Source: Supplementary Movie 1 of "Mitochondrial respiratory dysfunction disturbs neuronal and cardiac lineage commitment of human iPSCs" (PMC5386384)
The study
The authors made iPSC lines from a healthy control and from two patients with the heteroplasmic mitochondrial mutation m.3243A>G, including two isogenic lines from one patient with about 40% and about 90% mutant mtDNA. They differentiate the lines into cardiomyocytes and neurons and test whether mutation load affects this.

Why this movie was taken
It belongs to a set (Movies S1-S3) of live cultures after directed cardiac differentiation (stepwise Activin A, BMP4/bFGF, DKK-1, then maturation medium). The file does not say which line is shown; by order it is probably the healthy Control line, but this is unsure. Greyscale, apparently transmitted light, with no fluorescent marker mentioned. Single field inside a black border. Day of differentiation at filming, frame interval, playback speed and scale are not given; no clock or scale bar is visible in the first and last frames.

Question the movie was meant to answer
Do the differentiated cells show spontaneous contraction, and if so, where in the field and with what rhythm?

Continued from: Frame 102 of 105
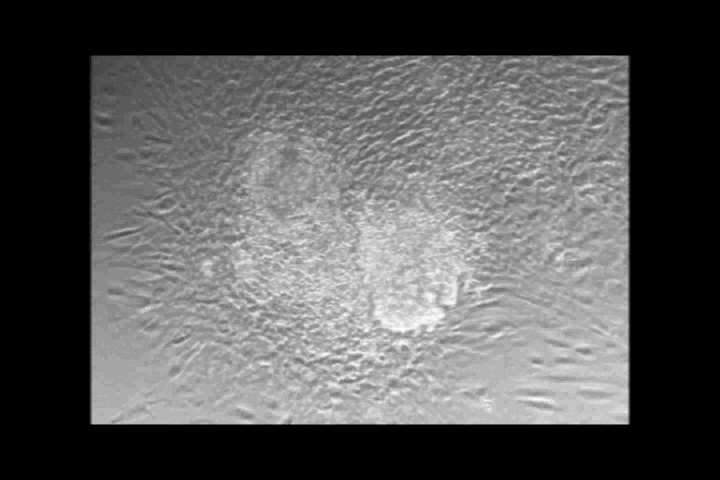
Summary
Human iPSC-derived cells have formed a mixed sheet with two dense mounds, ringed by crowded cells and sparse spindle cells. The right-hand mound beats twice. In cardiac tissue generally, pacemaker depolarisation spreads through gap junctions, calcium triggers myosin to pull on actin, and ATP-driven pumping helps it relax.

The first contraction begins between frames 6 and 10, is greatest at about frames 14 to 18 and is over by about frame 30. The mound then rests until frame 70. The second begins between frames 70 and 74, is greatest at about frame 82 and is over by frame 94. In each beat the lower part of the mound shifts away from the spindle cells toward its refractile margin by about 2% of the mound's width, up to about 4% inside. Separate lumps, a crease, a notched margin and a closed gap beside the block mark the contracted shape, and the smooth-margined shape is rest. The tissue around the mound is drawn toward it from several sides, and the two beats match almost exactly in pattern, which compression could not imitate.

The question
Yes, the movie shows spontaneous contraction. It is strongest in the lower part of the right-hand mound and about a third as large in its upper half. The left-hand mound moves a tenth as much or less, toward the active one, so it is probably pulled passively. The two beats are about 66 frames apart, and in each the mound is more than half displaced for about 13 frames. At a guessed 25 to 30 frames per second in real time this is 23 to 27 beats a minute, but the time scale is unknown. Each image is repeated for four frames, so timing is coarse. One interval cannot show whether the rhythm is regular. Cell identity is inferred from the beating, since no cardiac marker is shown, and neither the line nor the effect of mutation load can be judged.

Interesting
First, strong activity is confined to one mound. This could mean that cardiomyocytes are clustered there, or that conduction stops at its border. I am confident of the confinement and unsure of the cause. Calcium imaging followed by cardiac troponin T and connexin 43 staining of the same field would test it.

Second, the adjoining spindle cells follow the mound on each beat, but only by about a sixth of its movement, and those farther out not measurably. The force therefore dies away within a short distance. They may be weakly attached, or stiff matrix may absorb the force; I cannot tell which. Traction force microscopy at a high frame rate, with and without the myosin inhibitor blebbistatin, would map where the force goes.

Third, spindle cells fan outward from the crowded region. This alignment is clear, but its cause is a guess: steady tension from the mounds, or migration away from them. Laser cutting should make tensed cells recoil, while long time-lapse would reveal migration. Vimentin and smooth-muscle actin staining would help identify them.

